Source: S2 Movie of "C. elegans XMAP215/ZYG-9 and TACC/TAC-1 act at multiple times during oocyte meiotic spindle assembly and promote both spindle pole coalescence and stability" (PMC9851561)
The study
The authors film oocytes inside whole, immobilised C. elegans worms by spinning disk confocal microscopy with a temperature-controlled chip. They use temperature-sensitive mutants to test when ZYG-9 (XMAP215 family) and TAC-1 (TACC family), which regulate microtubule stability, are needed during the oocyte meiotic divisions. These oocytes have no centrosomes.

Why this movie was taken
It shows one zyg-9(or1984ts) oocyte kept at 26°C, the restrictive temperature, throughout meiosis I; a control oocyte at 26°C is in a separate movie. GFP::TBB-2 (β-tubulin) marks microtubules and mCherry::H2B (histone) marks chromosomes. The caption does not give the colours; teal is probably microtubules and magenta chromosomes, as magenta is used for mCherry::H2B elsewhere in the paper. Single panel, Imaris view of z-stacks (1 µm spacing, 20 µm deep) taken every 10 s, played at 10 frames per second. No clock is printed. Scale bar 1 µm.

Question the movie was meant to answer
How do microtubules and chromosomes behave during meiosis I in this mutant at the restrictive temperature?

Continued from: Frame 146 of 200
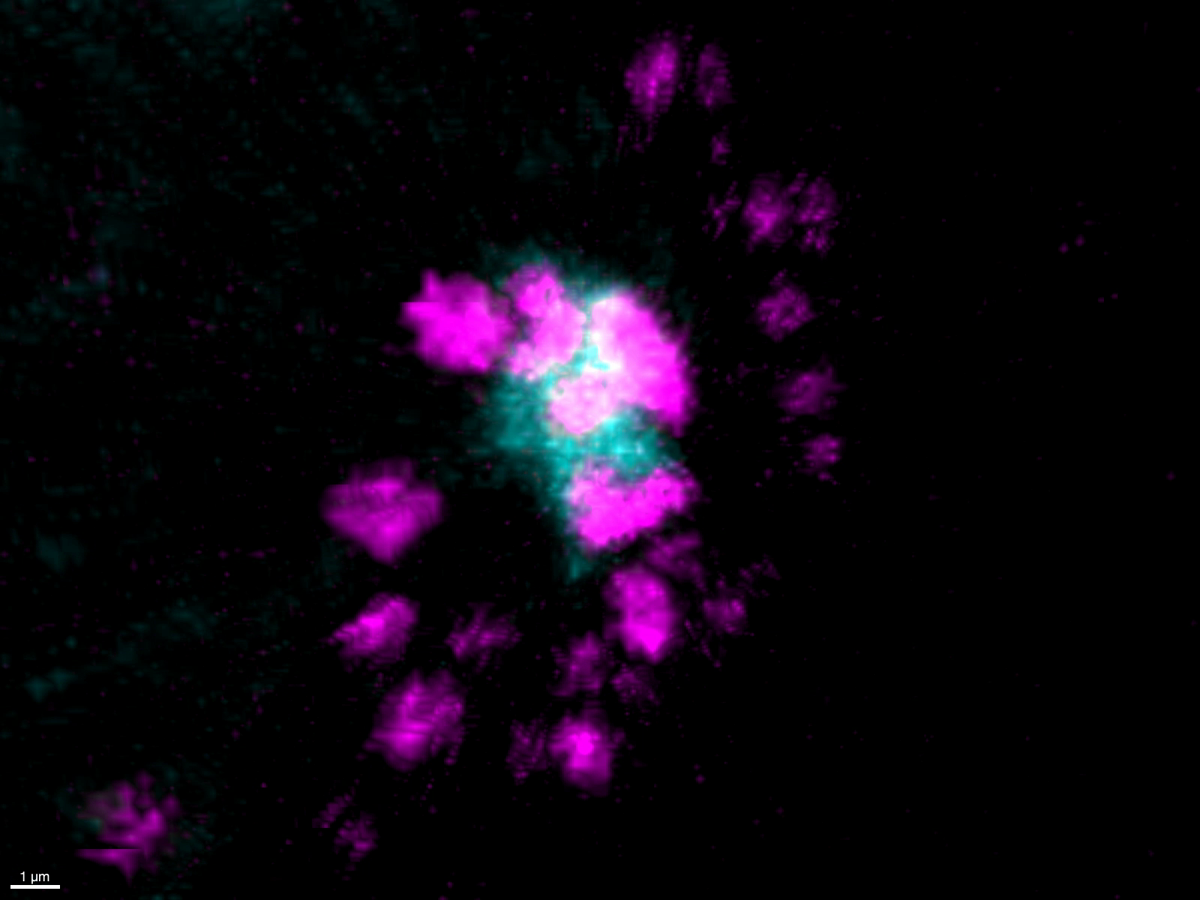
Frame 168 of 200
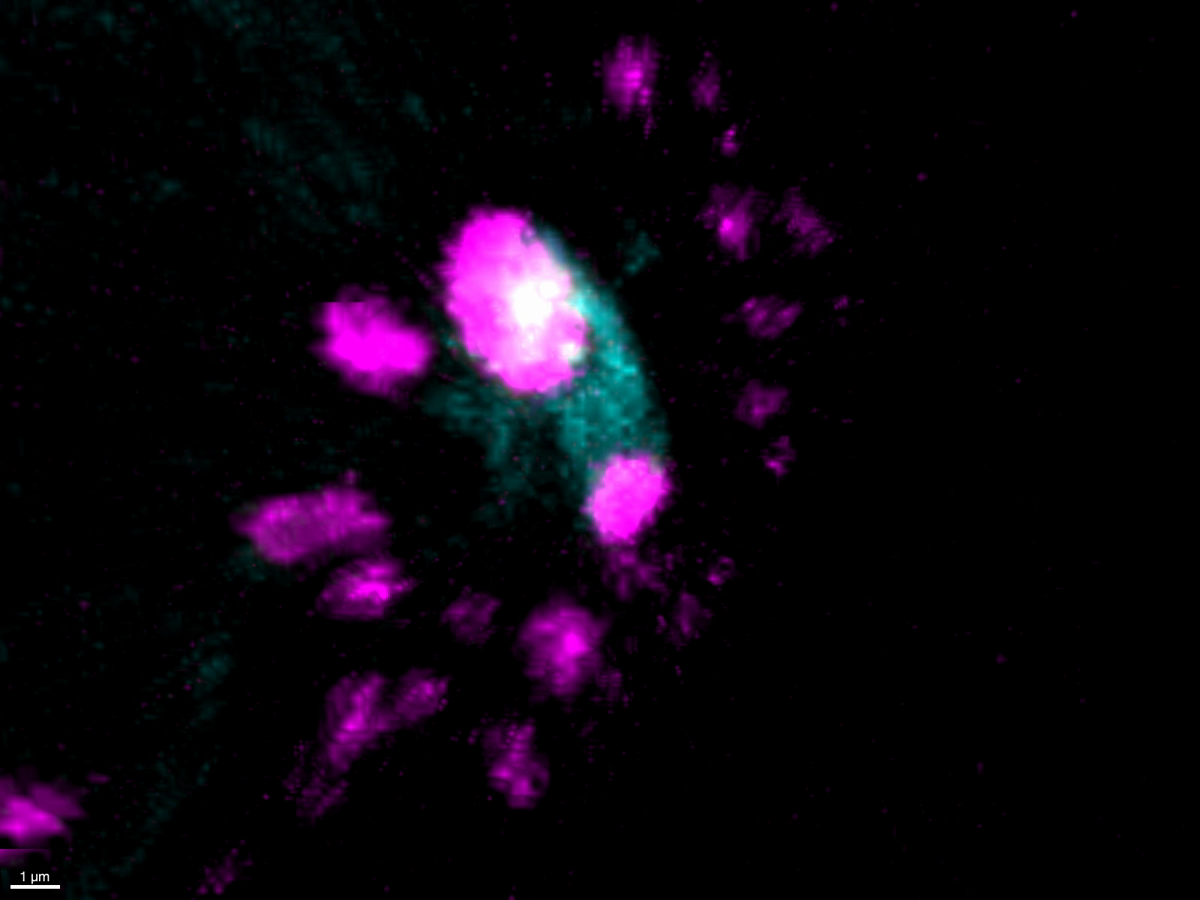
The oocyte resolves its chromosomes into two very unequal sets and moves them apart, the clearest anaphase-like movement so far. Over 220 seconds the large arc, side lobe and central lobe close into one oval mass, with clefts still visible about halfway. The lobes may have rejoined, or may simply be stacked in depth as the oocyte turns. The outer row condenses into a compact set with only about a quarter of the large mass's projected area, although overlap in depth could distort that ratio. Wild-type anaphase I would give equal sets, as a control oocyte at this temperature does.

Centre-to-centre distance stays near 3.5 µm for most of the interval, then reaches about 4.5 µm in the last 40 seconds. The control covers a similar range, from about 2.6 to 4.4 µm, in about a minute, so separation here is slow. Microtubules narrow into a band between the sets and along one flank, probably lengthening and pushing them apart, though tilt may contribute. The small set faces the outside sperm nuclei, so it is probably nearer the cortex, but no polar body is evident.

The round H2B mass beside the side lobe leaves and touches it again before drawing clear, as expected of a passing sperm nucleus.

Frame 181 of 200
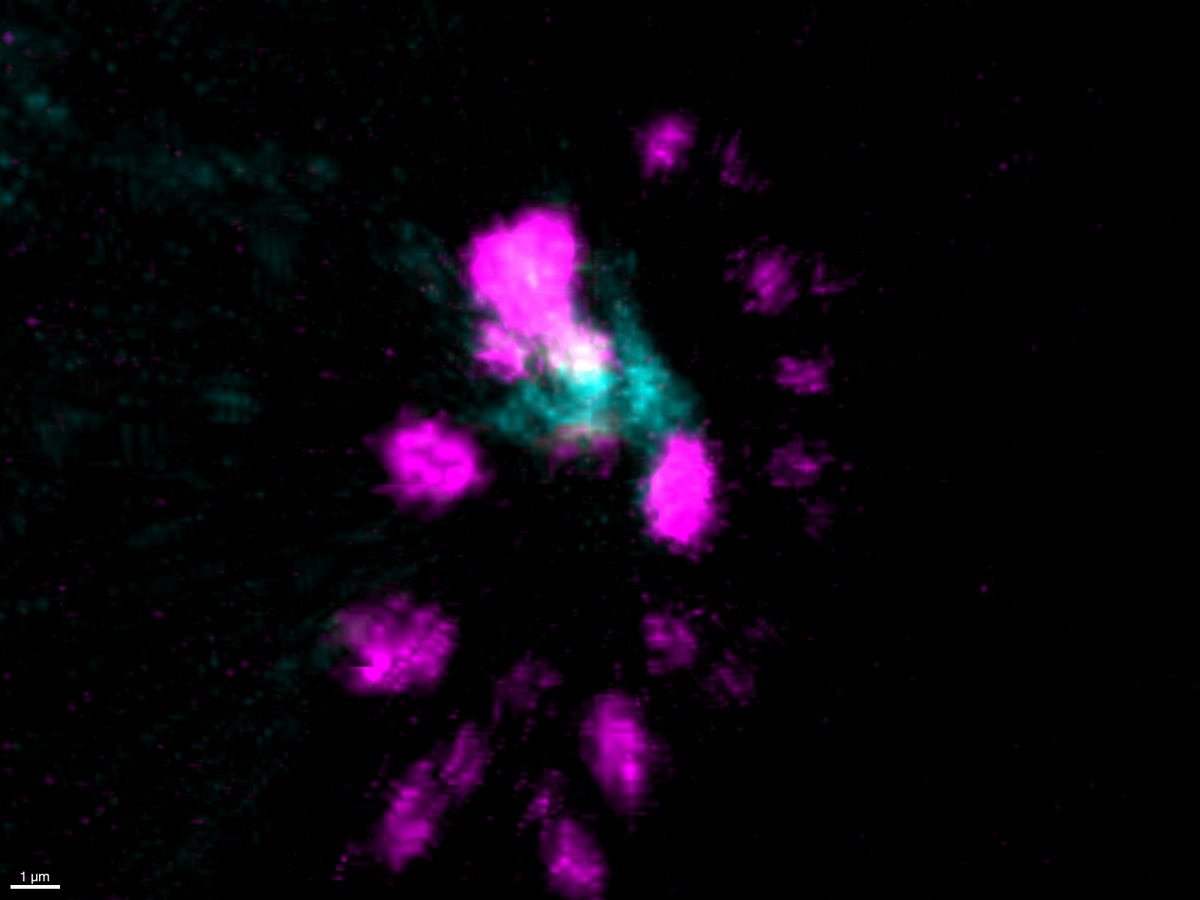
The oocyte is pulling its large chromosome set apart, leaving part of it lagging in the microtubules between the two unequal sets. Within about 70 seconds the oval mass stretches toward the small set and narrows into a neck, with a compact outer part and an inner part about 3.5 µm from the small set. The inner part then opens around a tubulin-filled cleft into side and central lobes, still joined to the outer part. This three-part arrangement resembles the earlier three-way opening and suggests that the large set never fully became one unit.

Outer part and small set reach about 6 µm apart by the midpoint, then draw slightly closer, so outward movement stalls. Microtubules concentrate beside the lagging lobes and below them. They are probably still pushing homologs apart, but in conflicting directions inherited from the three-poled spindle; depth overlap could make lobes look more joined than they are.

A faint H2B patch at the tubulin's lower edge is as dim as the outside sperm nuclei and far dimmer than the chromosomes, so it is probably another sperm nucleus rather than a laggard. No polar body is evident.

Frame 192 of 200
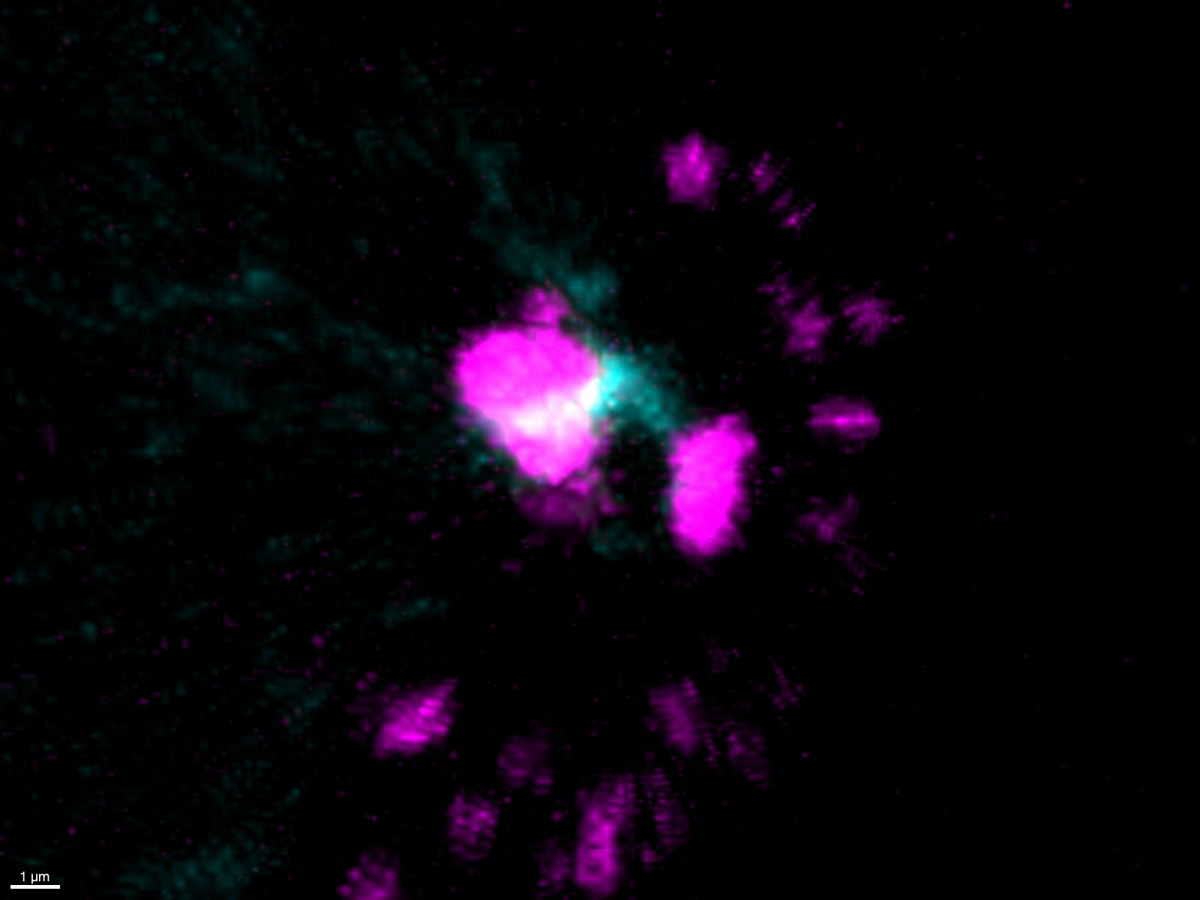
The oocyte is losing its anaphase separation rather than completing it. Within 20 seconds the lagging lobes and neck are drawn back into one large H2B mass, and over the full 110 seconds the centres of the two sets go from about 5 to 4 µm apart. The three-way opening again fails to last, so homologs pulled in conflicting directions probably remain entangled or still connected, though rotation could stack lobes in depth.

Microtubules shrink from a broad fan to a short band linking the large mass to the small set. Tubulin overlapping the inner face of the large mass peaks, then dims late. A thinning array probably cannot keep pushing the sets apart. Wild-type anaphase instead keeps lengthening between two equal sets; in a control oocyte at this temperature they reach about 7 µm apart.

The faint H2B patch stays by the spindle while a nearby sperm nucleus leaves, but it remains as dim as the outside nuclei, so a sperm nucleus at another depth is likelier than lagging chromatin. The small set widens into a bar but remains uncleaved from the oocyte as far as can be seen: no polar body is evident.

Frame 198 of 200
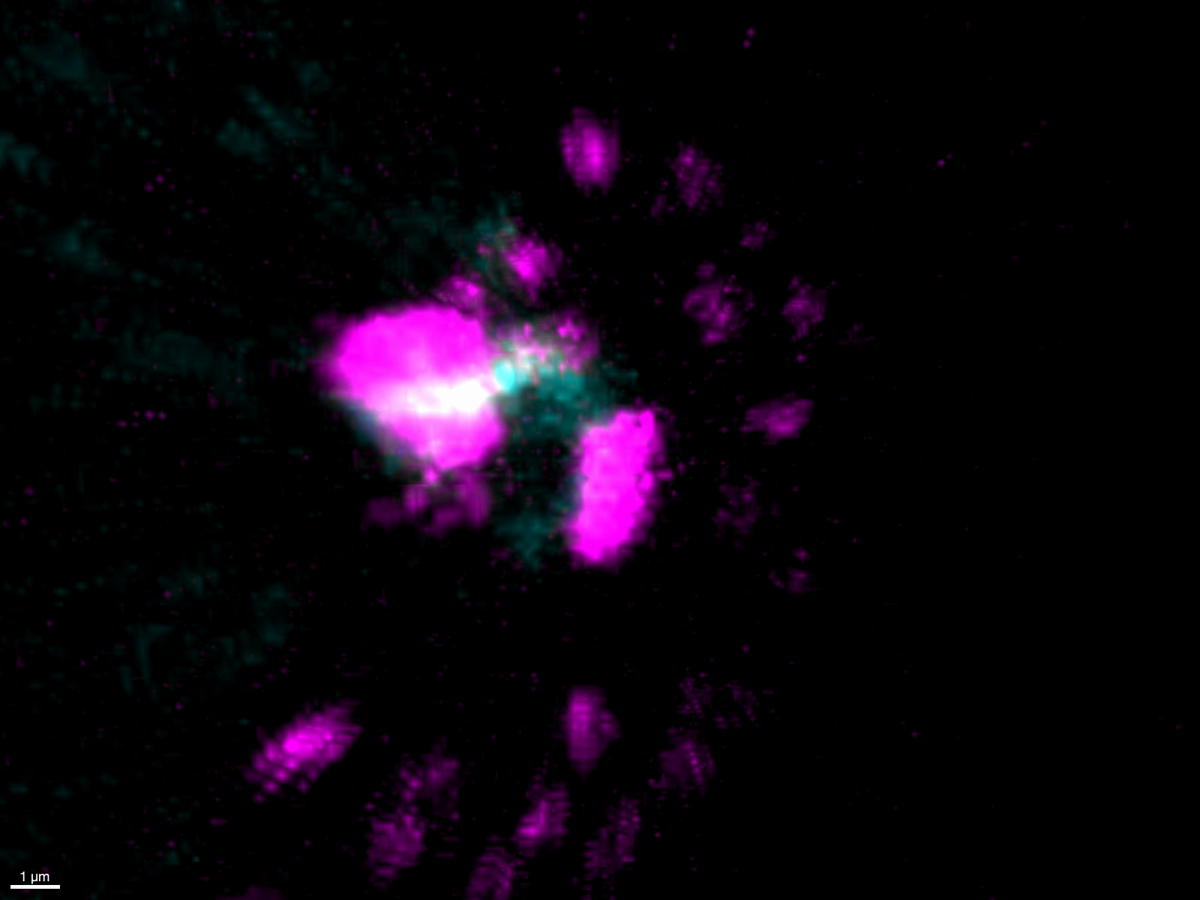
The oocyte makes no further progress in separating its chromosomes. Over 60 seconds the two unequal sets draw together from about 4 to just over 3 µm, then return to about 4.3 µm in the last 20 seconds. The large mass changes outline at the same time, so tilt or oocyte movement is more likely than renewed anaphase pushing.

Microtubules linking the sets loosen into a dimmer, diffuse band that probably transmits little force. A bright tubulin stripe persists across the large mass, so the late dimming I noted did not last. It may be a bundle trapped between unresolved homolog groups, or one lying above or below them.

Several faint H2B patches gather beside the large mass, as dim as the outside sperm nuclei. The lower patch shifts and breaks up in the same way, which also fits a sperm nucleus.

The small set stays compact, at a little under half the large mass's projected area, with no visible polar body. Late in this oocyte's meiosis I, the three-poled spindle has left an unequal, apparently unfinished division.

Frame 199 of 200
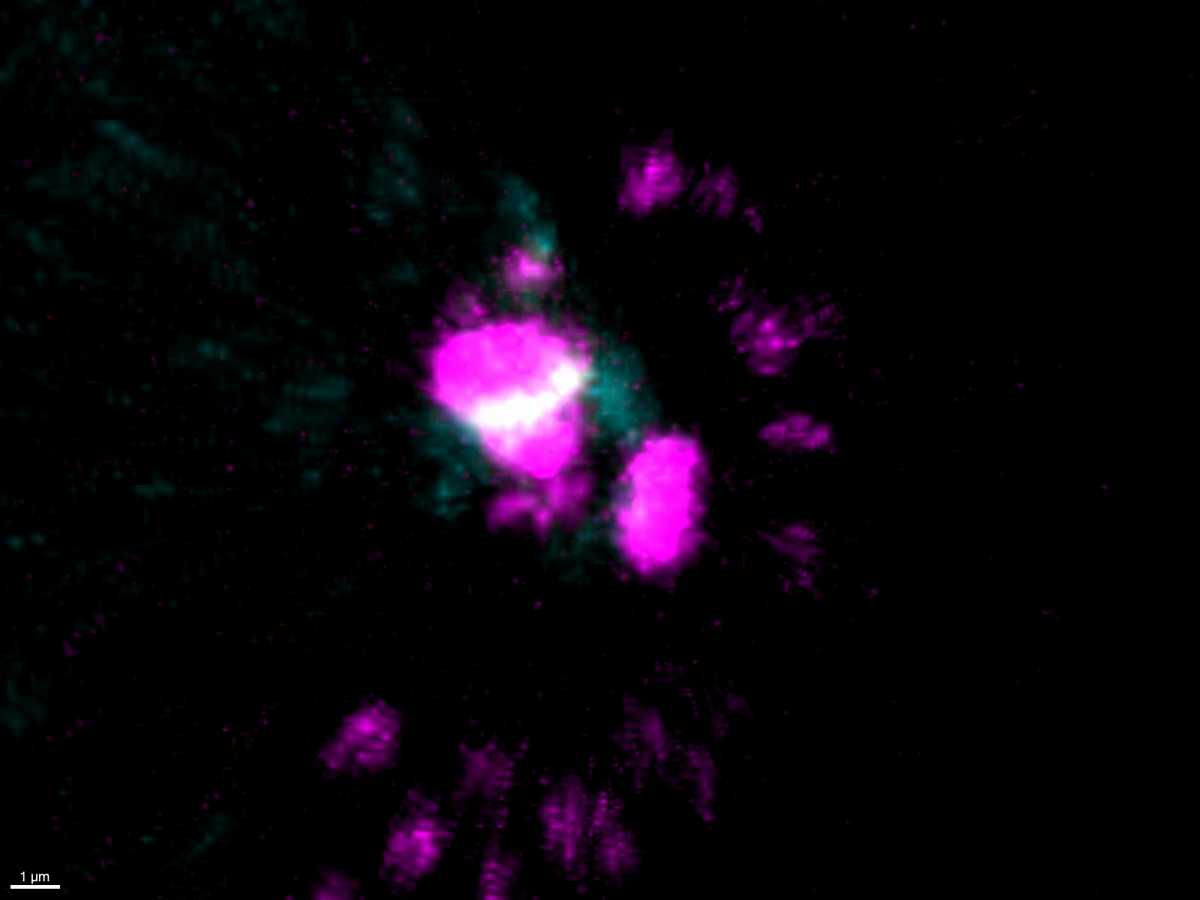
The oocyte makes no further progress in anaphase during these 10 seconds. The two unequal sets go from about 4.3 to 3.7 µm apart, within the range they have recently swung through. Both sets and many of the outside sperm nuclei shift in the same general direction, the large mass by nearly 2 µm and the others mostly less. Movement or rotation of the oocyte therefore explains the change better than pulling by the spindle, and it supports my doubt about the last apparent separation.

Microtubules still form a dim, diffuse patch between the sets, while the bright tubulin stripe moves with the large mass. That favours a bundle held within or against the chromatin, probably between unresolved homolog groups.

The faint lower H2B patch also moves with the large mass, farther than most sperm nuclei. Its dimness still fits a sperm nucleus better than condensed chromatin, and shared movement of the oocyte could carry both. No polar body is evident.

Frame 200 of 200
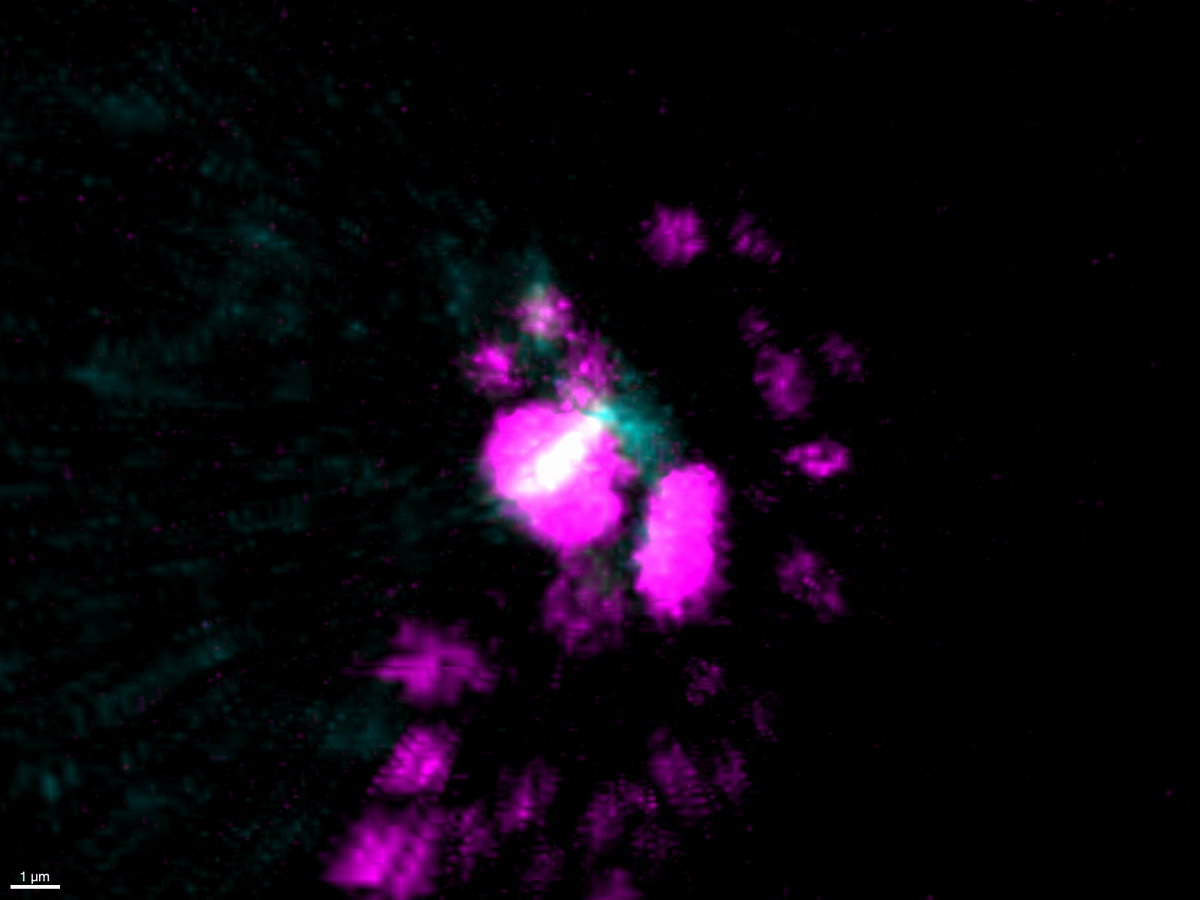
The oocyte ends the movie with its homologs unresolved and no anaphase force evident. The two chromosome sets go from about 3.7 to 3 µm apart in 10 seconds, but the large mass moves nearly 2 µm while the small set and most nearby sperm nuclei move about 1 µm the same way. The large mass also rounds up and its tubulin stripe turns by roughly 20°, so rotation of the oocyte explains the approach better than microtubules pulling the sets together.

The stripe now runs directly into the diffuse microtubules beside the small set, so it is probably a remnant of the anaphase array trapped against chromatin. The lower H2B patch outruns the large mass and spreads while staying dim, as a sperm nucleus at another depth would.

The small set now covers more than half the large mass's projected area, so division looks unequal but not extremely so, and changing orientation affects the ratio. No polar body is evident: without normal ZYG-9, this oocyte built a three-poled spindle, compacted it, and separated chromosomes only incompletely.

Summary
A *C. elegans* oocyte builds its meiotic spindle without centrosomes, by assembling microtubules around the chromosomes and gathering their ends into poles. With ZYG-9 heat-disabled, this oocyte formed a microtubule cage within about 3 minutes and gathered it into three main foci by about 4.5 minutes. From about 7 to 15 minutes, the poles spread and then drew together without merging, while the bivalents sat in three groups between pole pairs. Contraction fused two poles by about 17 minutes, and the spindle became one compact mass by 21 minutes, probably through inward sliding or shortening of microtubules. Most tubulin signal was lost by 23 minutes, leaving dim microtubules between chromatin sets. Homologs probably began separating around 24 minutes; two unequal sets were clear by 28 minutes. The larger set opened and re-formed around 30 minutes, and the gap then narrowed. At 33 minutes both sets remained close, with no visible polar body.

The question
In this mutant oocyte, microtubules assembled and gathered into foci, but coalescence into two poles failed: three poles persisted in frames 43–92 and then merged as the spindle compacted (101–126). Bivalents never formed a single plate. Chromosomes later separated slowly into unequal, incompletely resolved sets (146–200), with lagging lobes near frame 181. The separate control oocyte at 26°C had a two-poled spindle within about 5 minutes, shortened it to an equally compact mass, then parted two equal sets across a bright microtubule block to about 7 µm. Compaction is therefore normal; the three poles, weak anaphase array and unequal separation are the differences. A second oocyte of this mutant, heated from the multipolar stage, also compacted a multipolar spindle, split its chromosomes into about three masses and ended with two unequal sets. Homolog segregation is less certain here because tubulin saturates, chromosomes overlap in depth and the oocyte rotates. Without a membrane marker or later frames, failed polar body extrusion cannot be established. ZYG-9 knockdown in other work also gave unstable poles and often three chromosome masses (PMC7328010).

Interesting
1. The bivalents formed about three pairs, one between each pair of poles (frames 43–92). Each bivalent may be balancing between its two nearest poles, or bivalents may help determine where foci form; small spindle-like structures around bivalents are reported after ZYG-9 knockdown (PMC7328010). The grouping is fairly secure; the cause is a guess. Kinetochore markers and tracking in many multipolar oocytes would test it.

2. The poles spread to about 9 µm apart before drawing together (frames 58–126), much as the control's bipolar spindle shortened from about 10 to 6 µm. Shortening may thus be set by the approach of anaphase rather than by having two poles, so late merging need not be delayed bipolar assembly. Moderately sure, as tilt contributes. Photobleached or photoactivated tubulin marks would separate sliding from depolymerisation, and blocking anaphase onset would test the timing.

3. A bright tubulin stripe overlaps the larger chromatin mass late on (frames 198–200) and moves with it. Microtubules trapped between unresolved homologs could carry the three-poled geometry into anaphase. Low confidence, since the stripe could lie above or below. Higher axial resolution and labelled individual homologs would test this.

